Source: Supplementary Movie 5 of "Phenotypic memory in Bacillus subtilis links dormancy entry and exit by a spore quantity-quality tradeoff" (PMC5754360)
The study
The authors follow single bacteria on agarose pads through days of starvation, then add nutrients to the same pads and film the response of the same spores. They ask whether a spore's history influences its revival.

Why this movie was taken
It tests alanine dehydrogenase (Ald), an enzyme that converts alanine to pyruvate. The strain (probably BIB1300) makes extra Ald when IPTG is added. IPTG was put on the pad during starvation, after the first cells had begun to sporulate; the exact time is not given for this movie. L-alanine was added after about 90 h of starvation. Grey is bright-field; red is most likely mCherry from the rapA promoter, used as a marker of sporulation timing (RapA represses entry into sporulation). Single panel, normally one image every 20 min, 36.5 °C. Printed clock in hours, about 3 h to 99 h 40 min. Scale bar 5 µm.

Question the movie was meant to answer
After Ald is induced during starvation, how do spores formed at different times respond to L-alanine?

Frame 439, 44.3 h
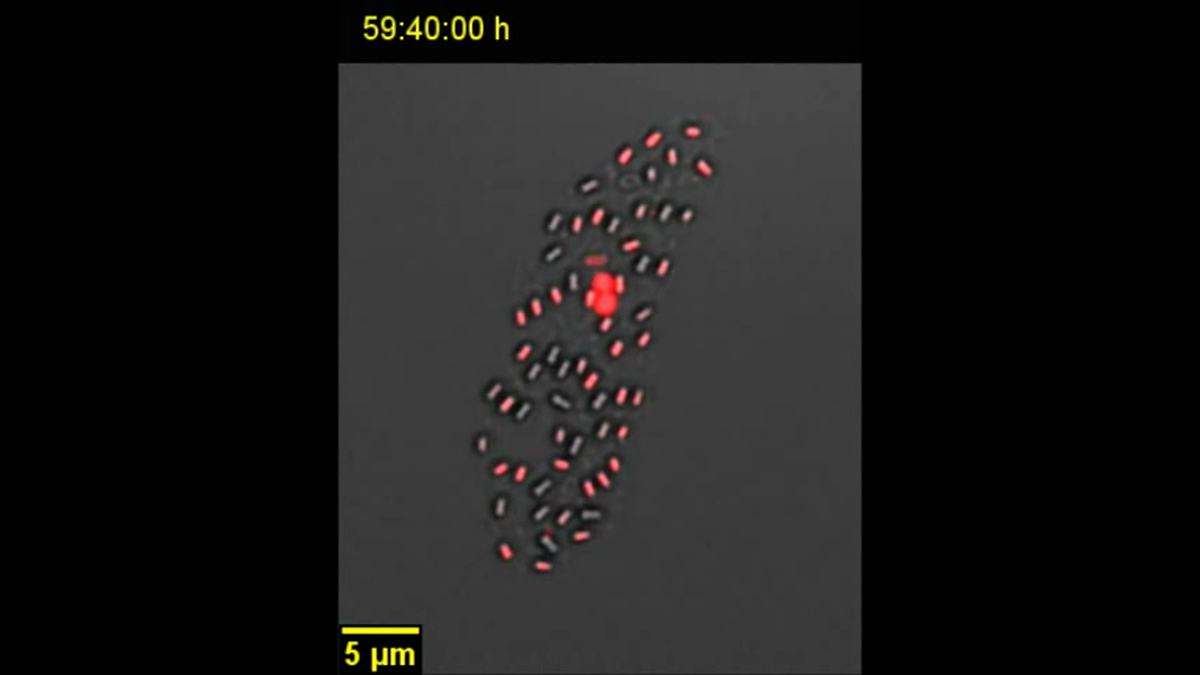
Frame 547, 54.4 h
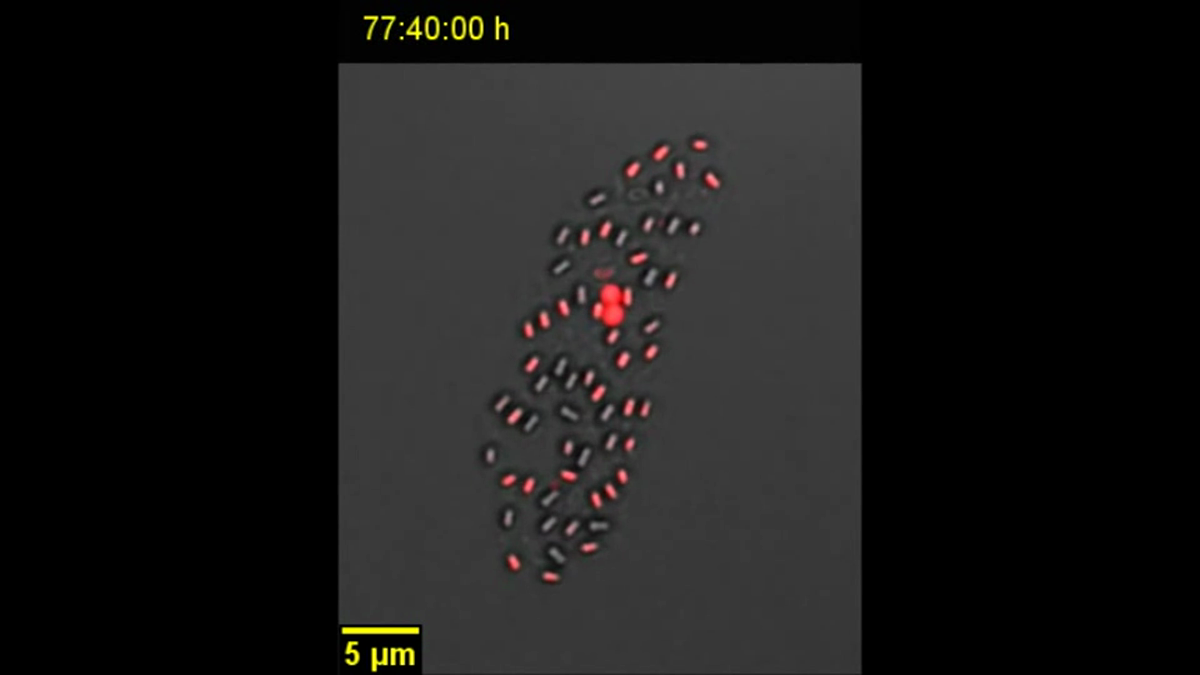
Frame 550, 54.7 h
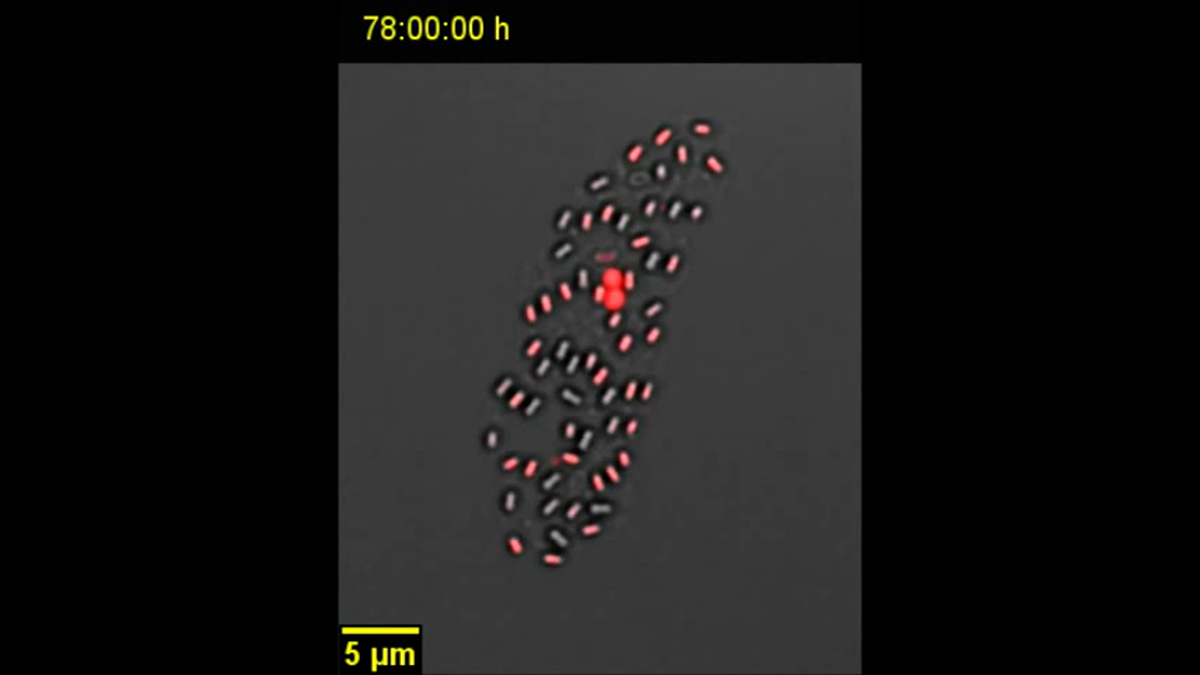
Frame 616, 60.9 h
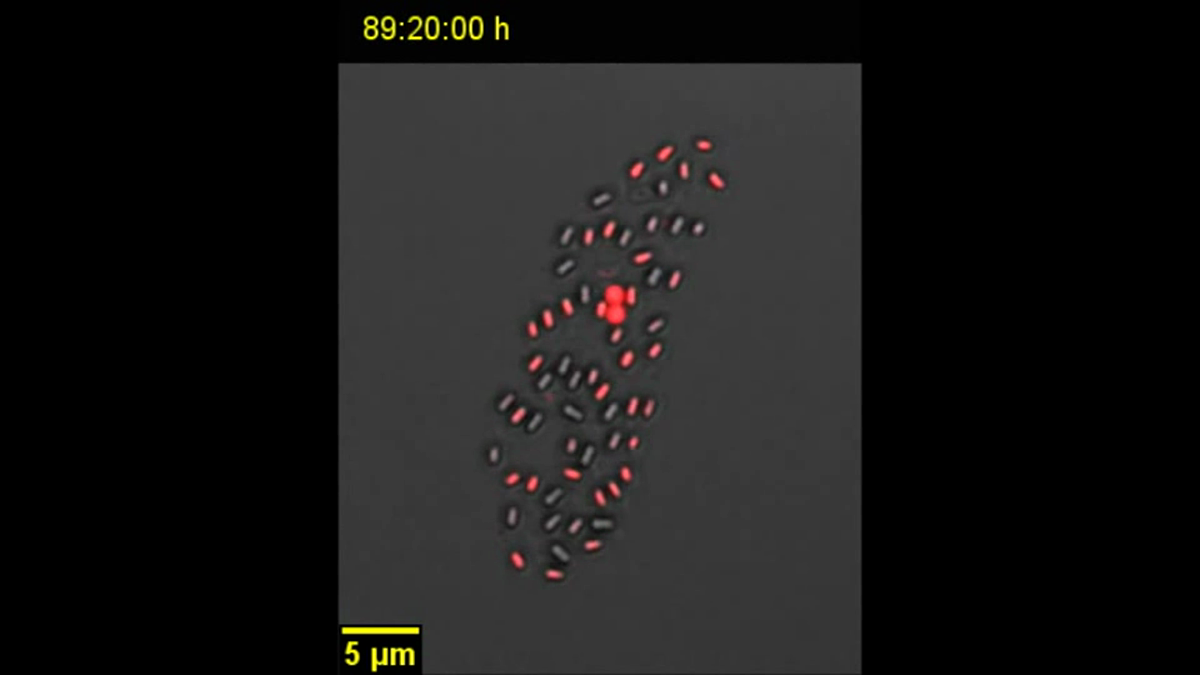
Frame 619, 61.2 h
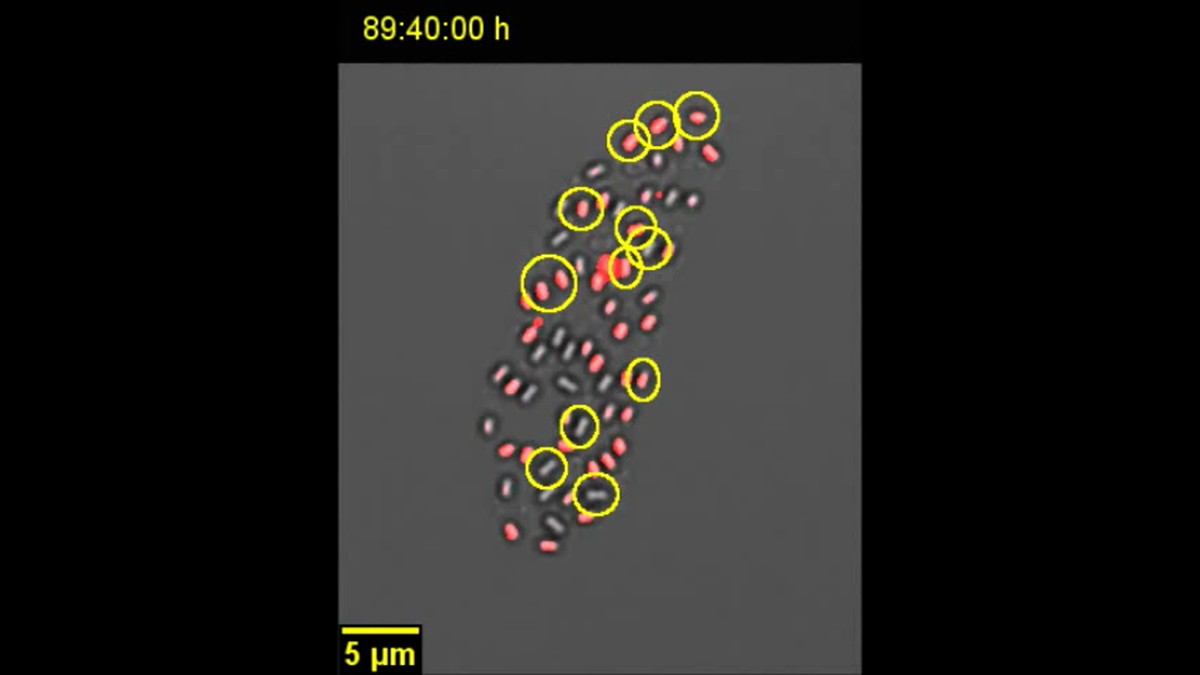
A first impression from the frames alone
A starving rod becomes two long-lived spheres resembling wall-deficient cells. Seen: swollen lobes are present by 43:00 and one disappears by 43:40. The survivor becomes egg-shaped, pushes out a second lobe near 48-49 h and forms two joined spheres by about 51 h. Its outline roughly doubles by 59 h, then both spheres hold strong mCherry until 89:20. Established: B. subtilis rods need an intact wall to keep their shape, and wall-weakened cells can survive as spheres if the membrane holds. Inference: this may be a rare alternative to sporulation or lysis under deep starvation, perhaps an autolysin-damaged or L-form-like cell. Growth is not proved, because osmotic swelling or an overlapped neighbour could enlarge the outline. Whether extra Ald contributes is unknown.

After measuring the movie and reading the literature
A starved bacterial rod swells into lasting spheres
In this colony one of the last four starving cells without a visible spore swelled into two joined spheres that kept their contents for over a day and a half, and similar swollen bodies, most of which finally burst, appear in three of five other movies, including one of a strain lacking the enzyme under test.

Wall state, membrane integrity and viability cannot be tested on these movies; nothing here is stained for them. What can be said is about shape, size and fate.

Of the last four rods without a visible forespore in this bundle, two lysed, one collapsed to a dim remnant and one became spheres. That rod swelled, was two-lobed by 43 h, and lost a lobe within 20 min. The survivor gained a second lobe at 49-50 h and stood as two joined discs, in red and bright-field, from about 51 h to 89:40.

The expansion is real: area rises from 439 px at 44 h to 953 px at 60 h while spores stay at 92-102 px. It then falls to 695 px by 87 h, which speaks against continued growth. Red is clipped, so protein amount is unknown. An automated roundness test failed on these lobes because spores touch them, so sphericity before up-shift rests on the images.

After up-shift one body remains, with a measured aspect of 1.04. It persists to 99:40 and does not grow while neighbouring spores do. The other seems lost already in a frame stamped 89:40, so L-alanine is not clearly the cause.

Long-lived swollen bodies occur in 3 of 5 other movies. In the ald deletion (Movie 4) segmented bodies fall from 17 at 70 h to 8 at 103 h, before nutrient, and from 7 at 106 h to 0 at 123 h, after it; several vanish abruptly, leaving red debris. Crowding makes these counts approximate. Movie 8 has one close copy and Movie 7 a few. Movie 2 has only a brief small sphere, and in Movie 1 late cells fade as rods. So extra Ald is not required; whether it alters frequency is untested, and the wild type beside the deletion has no red reporter.

Delayed autolysis through a swollen, spheroplast-like stage fits best. Swelling and sudden loss are seen; a weakened wall and an intact membrane are inferred. A walled swollen cell is not excluded. Oligotrophic coccoid cells are smaller than their parents. Prophage-driven extrusion leaves wall shells.

The paper's image of this colony (Supplementary Fig. 5b) shows one of the bodies without comment, and Fig. 9 and Supplementary Fig. 4 do not discuss such cells. Wall-deficient spheres and starvation lysis are both known, so this is a new setting for a known kind. What remains new is the slow time course without a listed wall-acting drug. Wall, DNA and membrane-potential stains on these pads would decide it.

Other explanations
(1) L-form-like cell able to proliferate, about 6%. For: new lobe, doubled outline. Against: area peaks near 60 h then shrinks, no third lobe, no growth in L-alanine (1 of 1), 7 of 7 comparable bodies in Movie 4 lost.
(2) Walled cell that slowly grew, divided and became coccoid (PMC6385201), about 15%. For: two lobes with a waist, slow expansion while neighbours release lysate. Against: lobes wider than the parent rod, second lobe formed in 1-2 h; a walled, swollen cell is not excluded without a wall stain.
(3) Overlapping or upright rods, about 5%. For: crowded colony, red blur, no z-stack. Against: one body tracked at 20-min steps, two discs in bright-field, an isolated small sphere in Movie 7.
(4) Gain, focus or saturation, about 1%. Spore area flat while this body doubled; absolute size is still uncertain.
(5) Prophage endolysin damage with membrane extrusion (PMC5589764), about 5%. For: lobe pushed out. Against: there the wall shell stays and the cell becomes a ghost. Untested here.
(6) Ald or IPTG effect, about 3%. Against: Movie 4. A change in frequency is not testable from one induced colony.

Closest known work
Nearest paper opened: PMC6385201 (passages). Starved non-sporulating B. subtilis shorten by 40%, become almost coccoid, keep a membrane potential and grow very slowly. Same: non-sporulating starved cells outlasting others in rounder form. Different: there cells get smaller; here the cell swells and comparable bodies mostly burst.
PMC5589764 (opened, passages): prophage endolysin makes holes, membrane protrudes, ghosts remain. Same: possible wall damage and extrusion. Different: wall shell kept; no days-long swollen cell described in the passages read.
PMC5847170 and PMC5390494 (abstracts only): Gram-positive L-forms need osmoprotection; different trigger. PMC13749677 (opening only): bioenergetic state and lysis, not read, could overlap.
Left as new: the time course of swelling to lobes and rupture during starvation on a pad, with no wall-acting drug listed.

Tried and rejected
Red intensity as protein retention: rejected, clipped. Red mask at threshold 150: neighbours merged (solidity 0.66-0.9), replaced by an opened mask. Automated roundness: fails on the known case when spores are attached (0 of 2 lobes at 501 and 601), so not used as evidence of absence. Automated counts: threshold- and size-dependent (Movie 8 falls to 0 at 601 although two small lobes are still visible), so only a guide. Fusion of two spheres at up-shift: apparent volume not conserved (about 3.2 to 1.3 µm³), loss preferred, but display gain changed. L-alanine as cause of that loss: it seems gone in frame 619, before the up-shift card. Higher frequency in the ald deletion than in wild type: dropped, because the co-cultured wild type carries no red reporter and cannot be scored.

